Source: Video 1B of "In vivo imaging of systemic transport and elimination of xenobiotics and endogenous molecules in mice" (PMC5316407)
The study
The authors set up two-photon microscopy of the intact liver, kidney and intestine in living, anaesthetised mice, to follow how compounds and cells move through these organs.

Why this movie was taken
It is part of the basic description of liver parenchymal cells (hepatocytes), which lie in sheets along the blood sinusoids. The mouse is an mT/mG reporter, in which all cells express membrane-targeted tandem dimer Tomato (red); no treatment is mentioned for this movie. Video 1A is the companion liver view, excited at 800 nm; this one is at higher magnification. Single panel, one red channel, raw data without registration or de-shaking. The printed clock runs from 0 to 10 min over 60 frames, so about 10 s per frame (calculated). Scale bar 10 µm. No cells or structures are labelled in the frames.

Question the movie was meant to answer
At this magnification, what membrane-labelled structures can be made out in the liver tissue, where are they, and does anything about them change over time?

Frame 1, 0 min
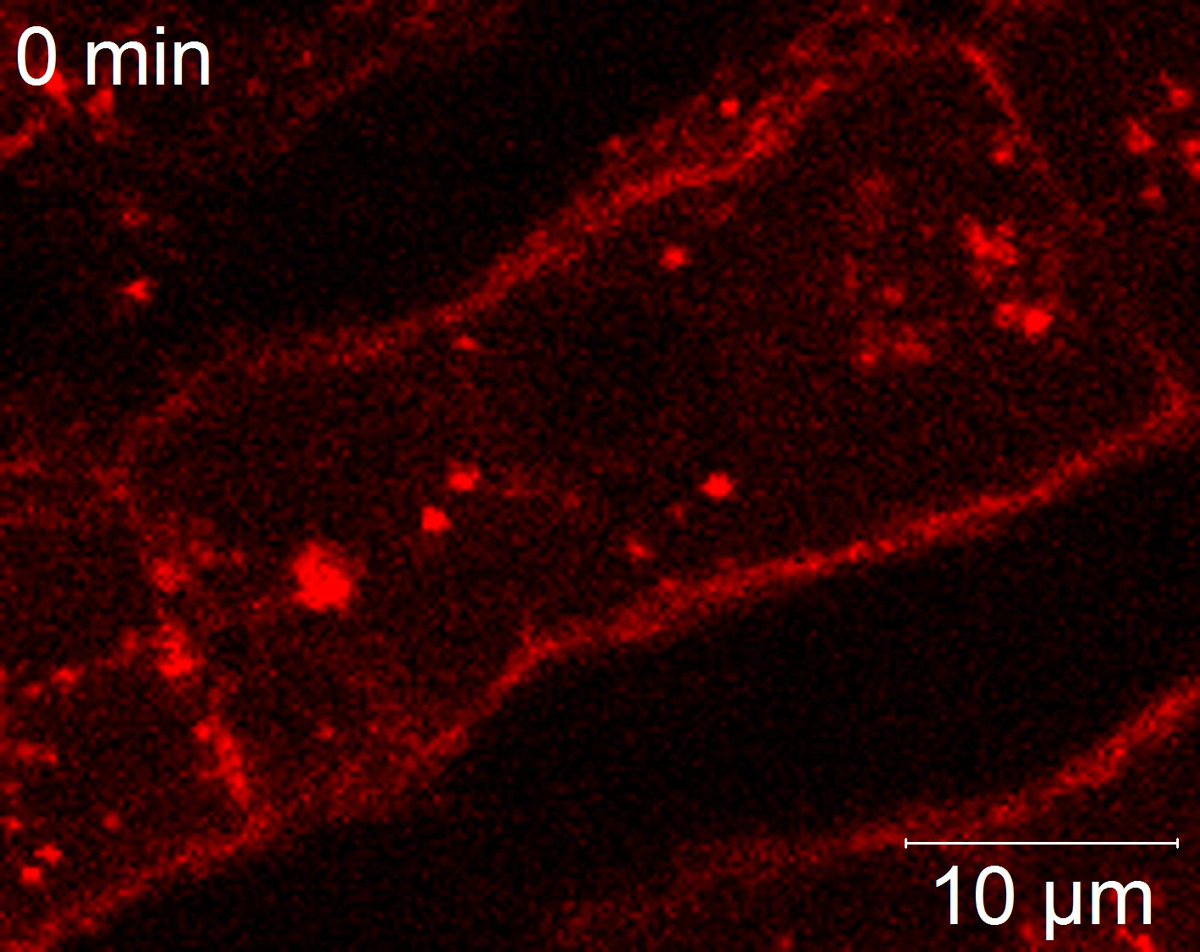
Hepatocytes form plates between blood sinusoids. Their sinusoidal faces exchange material with plasma through a thin, fenestrated endothelium, while contacts between neighbours normally enclose the bile canaliculi. Membrane also cycles continuously between the surface and endosomes, with some cargo going on to lysosomes or bile. Here every cell carries membrane-targeted tdTomato and no treatment is mentioned, so the movie follows baseline membrane organisation and any movement within it over 10 minutes.

At the start, a stretch of plate about 37 µm long lies between two dark, unlabelled channels. Mouse hepatocytes commonly have volumes around 5,000 µm³ (PMC4764584), roughly 17 µm across, so this stretch may hold two cells rather than one. The lower channel is roughly 8 µm wide with a membrane on each side, which fits a sinusoid. The long borders are continuous and probably combine hepatocyte and endothelial membranes, because both cell types express the reporter; the split upper border may show these layers separating. Near the middle, a round, dimmer area 5-6 µm wide excludes the cytoplasmic haze and is probably a nucleus.

At one end, a patchy, beaded border meets a neighbour. A dark gap about 1.5 µm wide beside it could be a bile canaliculus in cross-section, although one frame cannot confirm it. Discrete puncta lie in the cytoplasm, with loose clusters toward the opposite end and one body about 2 µm across near the beaded border. They are probably endosomes or lysosomes carrying internalised membrane, although autofluorescent lipofuscin could contribute. One frame cannot show which puncta move.

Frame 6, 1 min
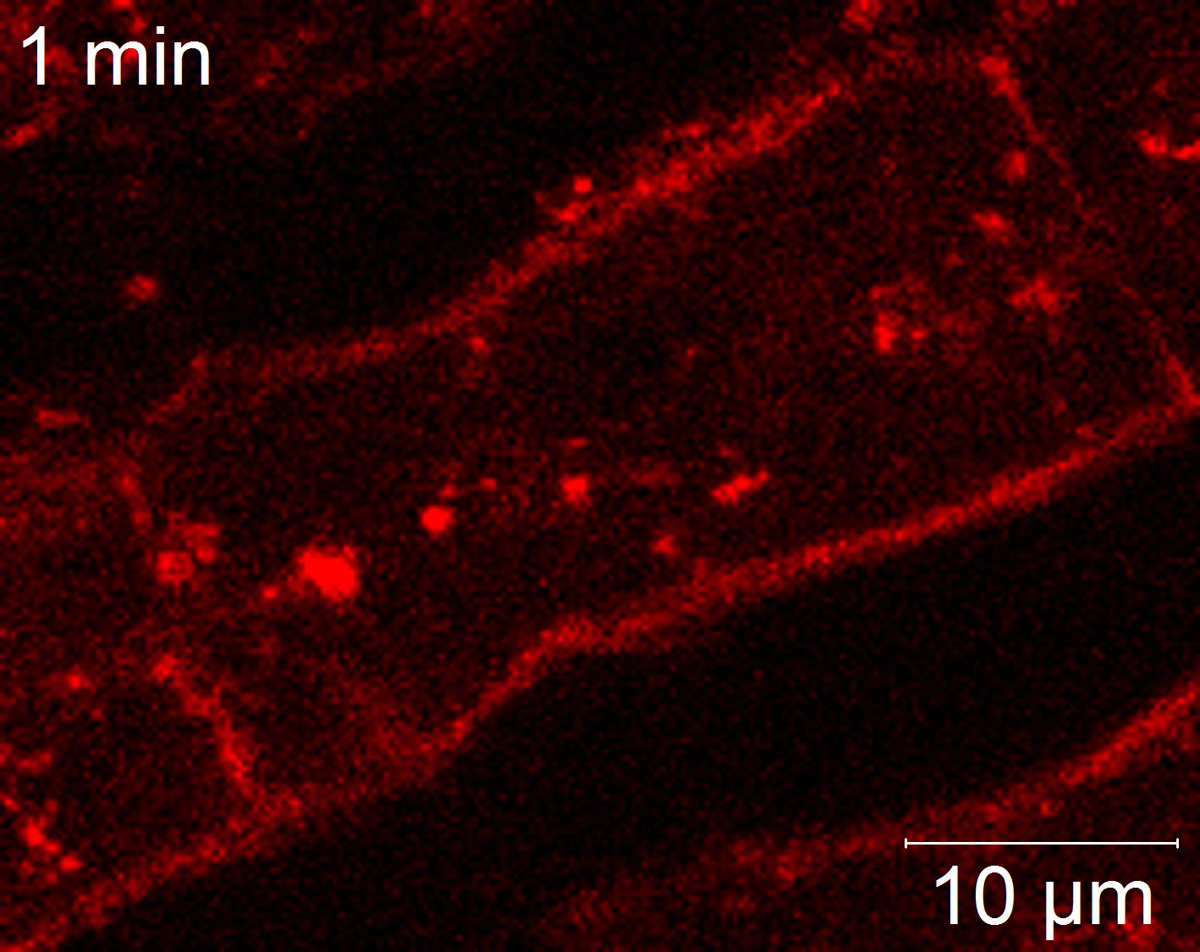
The hepatocytes keep their outline while the membrane-bearing bodies inside rearrange, so internal traffic changes faster than the surface. One punctum near the upper sinusoidal face moves about 1.5 µm inward within roughly 20 s, reaching the rim of the dim, nucleus-like area, then dims almost to nothing. It probably left the optical plane, because fusion or loss of its tdTomato would look the same in a single section. Below the same area, a punctum becomes an elongated, lobed body, and the clusters at the far end regroup. This fits endosomes or lysosomes being pulled out or docking, though merging is not shown.

A thin line about 3 µm long runs inward from a spot under the upper sinusoidal face and is seen in several successive frames. It keeps its position while nearby puncta move, so it is probably a cell-cell border cut edge-on, which would support two hepatocytes here.

The long borders shift only slightly together, probably with tissue motion, so independent displacement of puncta suggests short cytoskeletal runs or constrained jostling. The 10 s sampling would miss fast motor runs.

The largest body stays near the beaded border, as a bulky late endosome or lysosome might. Beside that border a small ring with a dim centre is now clearer, perhaps a vacuole's limiting membrane.

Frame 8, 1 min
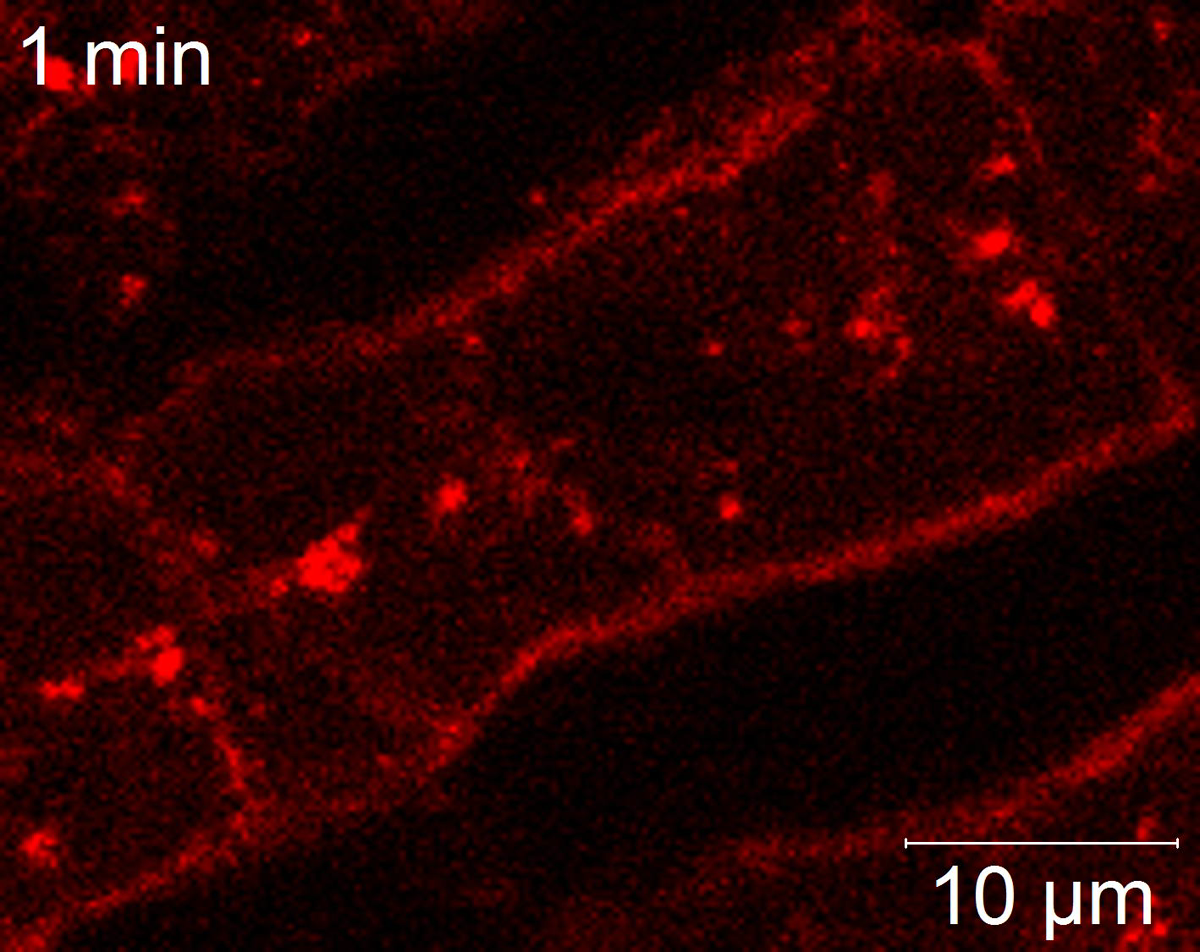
The hepatocytes keep remodelling their internal membrane compartments within about 20 s, and these behave more like clusters of small endosomes or lysosomes than fixed granules. The largest body first stretches toward the beaded border, then becomes lumpy with a projection pointing the other way, so the single body I described is probably several docked vesicles, or one organelle extending tubules. The mid-plate lobed body turns, then leaves a compact punctum with a faint spot about 1.5 µm away. Nearby, two puncta become one. These look like separation and fusion, but a partner leaving the optical plane would do the same.

The ring by the beaded border fades while a spot on that border brightens, which fits a mobile vacuole. The separate dark gap beside the border stays where it was, as a canaliculus should. From that gap a faint, straight line runs to the lower sinusoidal face and closes off a small wedge of cytoplasm, probably the obliquely cut edge of another hepatocyte. The thin end borders also fade, so a focus shift may explain some of the lost ring and the new far-end puncta. The sinusoidal borders remain continuous.

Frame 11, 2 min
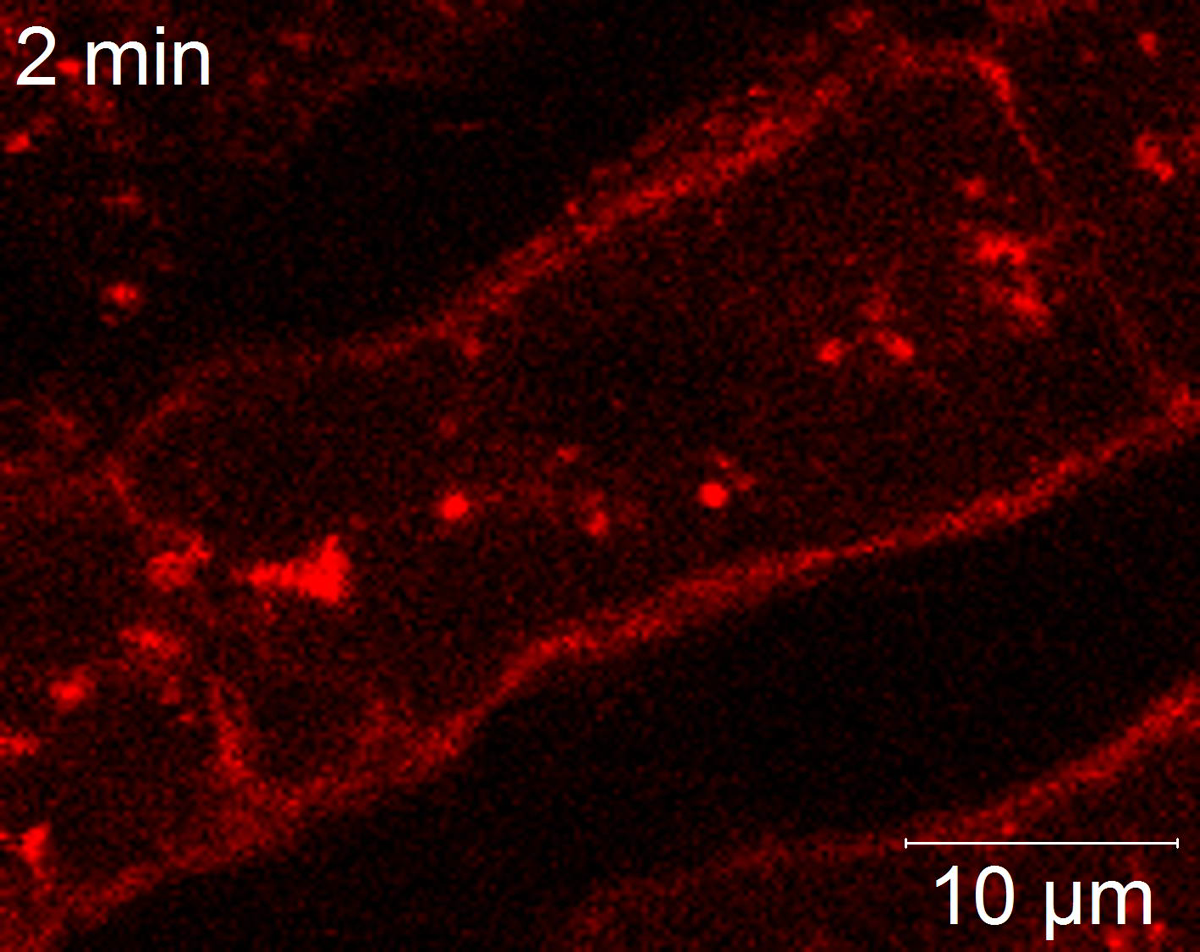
The hepatocytes keep their internal membranes in motion while the sinusoidal borders hold their shape. The largest body draws in its earlier projection and forms a tapered tail toward the beaded border. The tail is there within 10 s and lasts through the interval, so it is probably a real tubule or a chain of docked vesicles rather than flicker.

The thin line beneath the upper sinusoidal face returns at the same place as in the first minute, now as a beaded thread about 3 µm long reaching mid-plate. A second faint line continues obliquely from mid-plate to the lower sinusoidal face, passing the nucleus-like dim area on its beaded-border side. Together they nearly span the plate. A shared border between two hepatocytes explains this better than a passing carrier, and it would leave the dim nucleus in the far-end cell.

The bright spot on the beaded border stretches along it, then dims as a looped patch nearby strengthens; transfer between them is not shown. The thin end borders sharpen again, so the ring's earlier fading was probably partly a focus shift.

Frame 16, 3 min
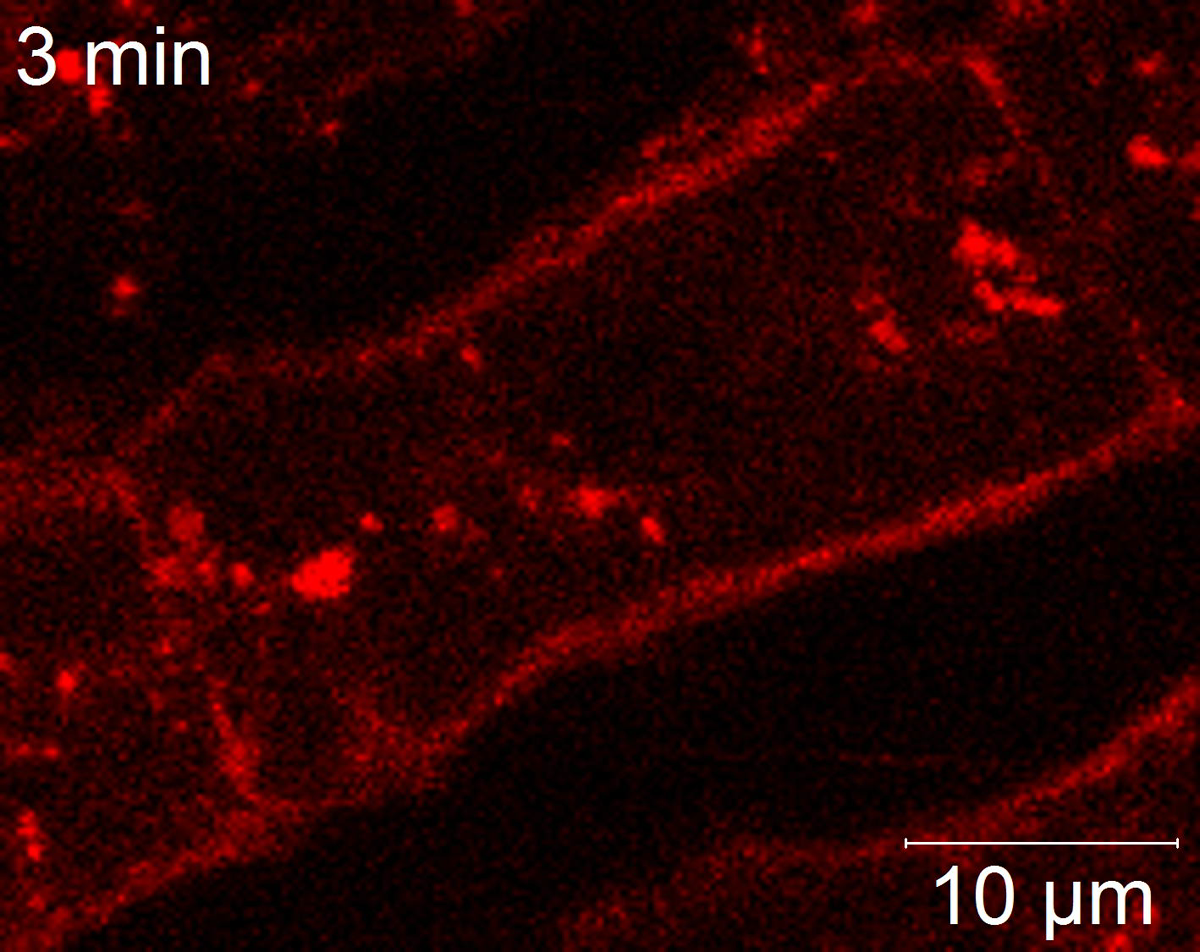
The hepatocytes keep breaking up and regrouping their internal membrane compartments, again with little change at their sinusoidal faces. The largest body loses its tail: within about 20 s the tail resolves into separate puncta between the body and the beaded border, while the body rounds up. One spot is still about 3 µm from the body's centre at the end. This fits a chain of vesicles undocking or a tubule pinching apart, but doesn't show delivery to the border.

Below the nucleus, the brightest punctum vanishes within about 20 s. A faint, broken streak then appears along the plate's long axis, and new puncta brighten near that line. Organelles may be sharing a microtubule-guided path, but the new puncta gather where the probable cell-cell border lies, and I cannot match old puncta to new ones.

At the far end, patchy clusters consolidate into two brighter bodies while the group beside them fades into specks, then partly regathers. These opposite changes argue against focus drift alone and favour local clustering, without proving fusion.

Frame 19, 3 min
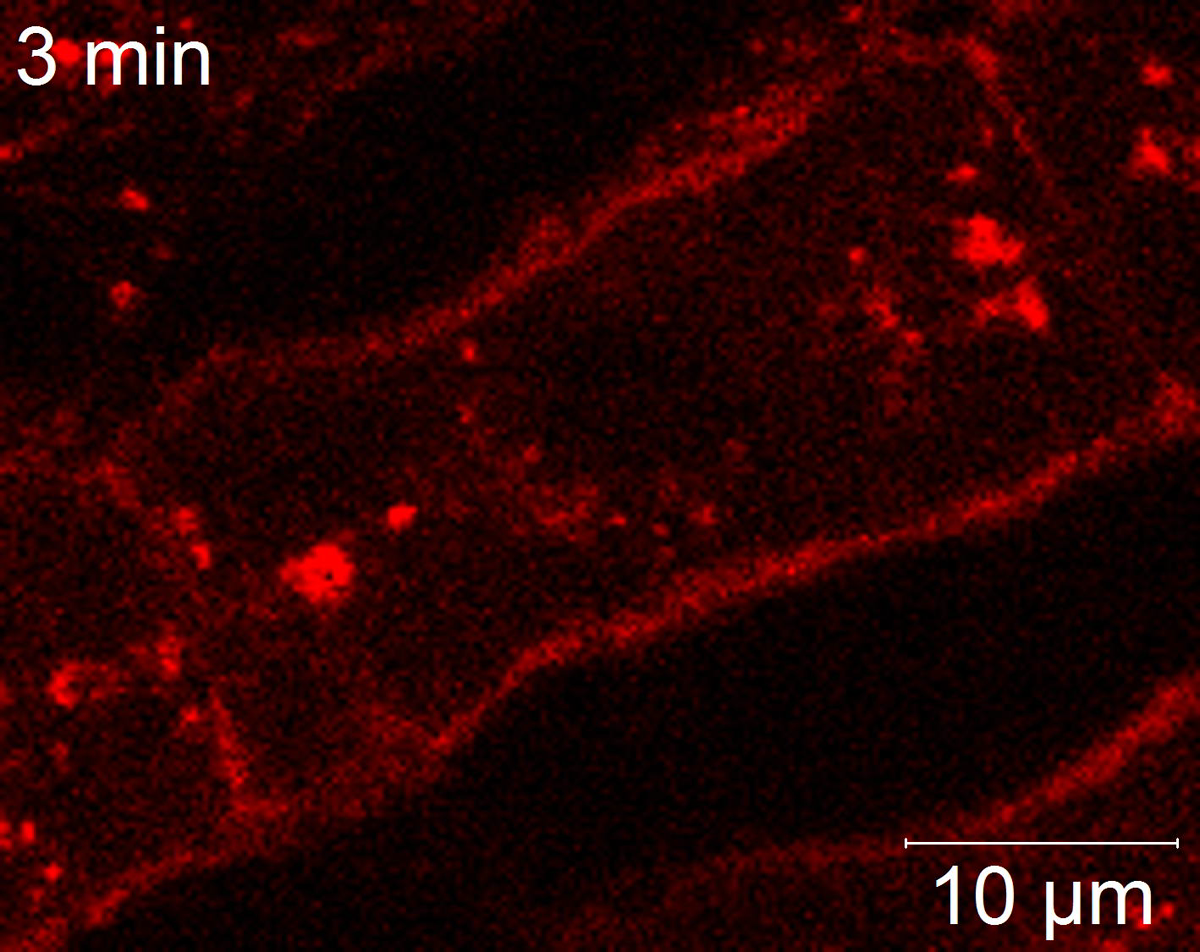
The hepatocytes keep sorting their internal membranes into a few lasting hubs and many short-lived satellites. The puncta between the largest body and the beaded border disappear within about 10 s, while the body stays put and broadens from roughly 1.9 to 2.4 µm across its short side. It may have recaptured some of them, as a late endosome or lysosome could, but no docking is seen, and loss from the optical plane is equally possible. On its mid-plate side, two weak puncta give way to one brighter one, again without a visible merger.

The bright mid-plate punctum is lost into a faint, curved line that hugs the nucleus's near side and points toward the spot under the upper face. That spot has not moved since the start, so line and spot are probably the shared border of two hepatocytes rather than dispersing vesicles. The two far-end bodies persist, which supports stable clustering there rather than chance overlap.

Across the beaded border, the neighbouring cell gathers membrane too: a spot enlarges into an open ring, briefly joined by a faint band to a patch near the border. This fits a vacuole or curved vesicle cluster. Both sinusoidal faces remain continuous.

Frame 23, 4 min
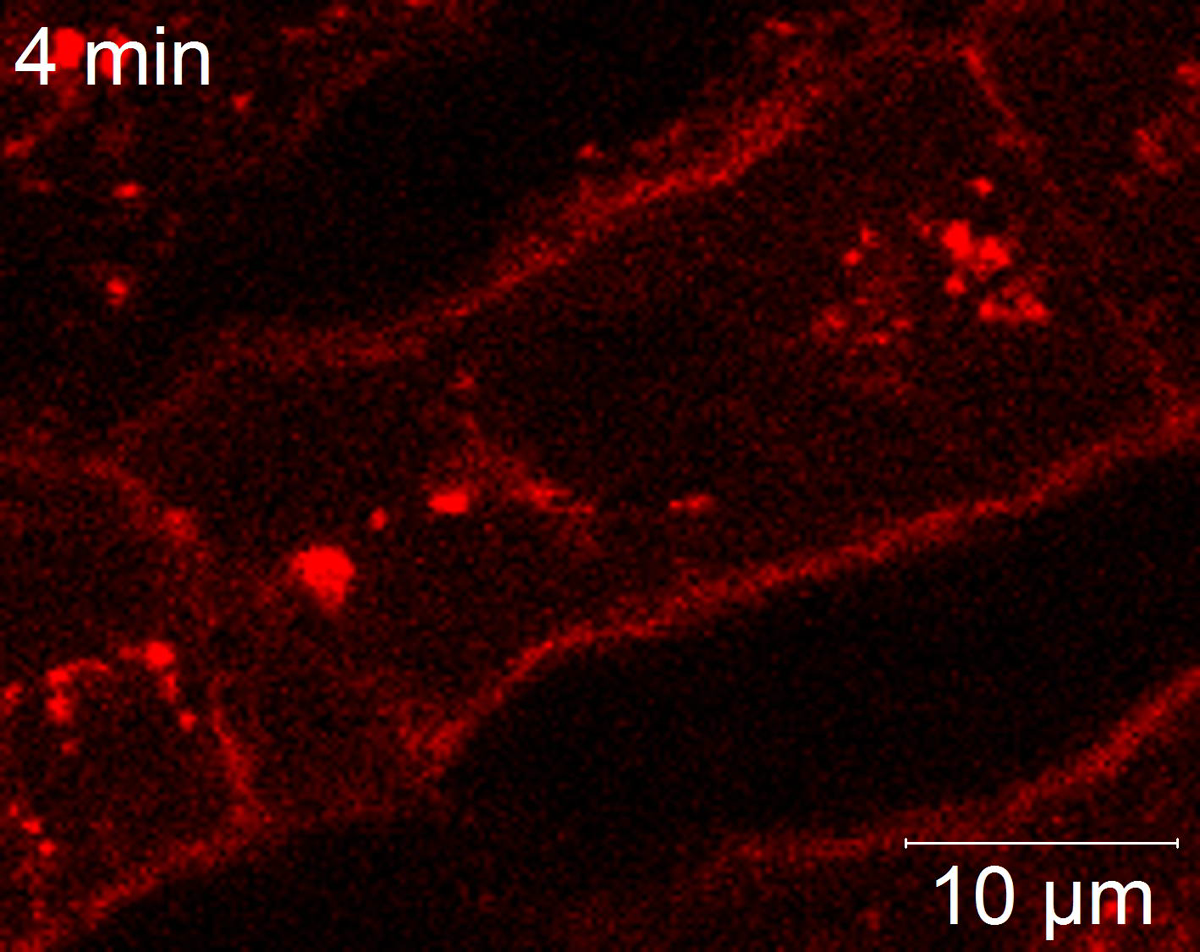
The far-end hepatocyte loosens its membrane hubs while its probable border with the next cell becomes easier to see. The two far-end bodies elongate, turn lumpy and part into at least five or six puncta, so they were probably docked vesicles that had not fused.

At mid-plate, the curved thread about 6 µm long persists and thickens into a streak. It lies on the course of the earlier lines, so it is probably the shared border with endosomes gathered along it; a tubular endosome is still possible. The bright punctum beside the largest body moves about 2 µm toward this streak in roughly 40 s, with one small backward step, slow net travel that suggests pauses. The round, dim area between thread and far-end clusters is about 6 µm wide and has kept its place, which identifies it with fair confidence as a nucleus, although no envelope is visible.

In the neighbour, the faint band strengthens into a beaded arch reaching the shared border. The ring I called a possible vacuole was more likely one bend of this chain.

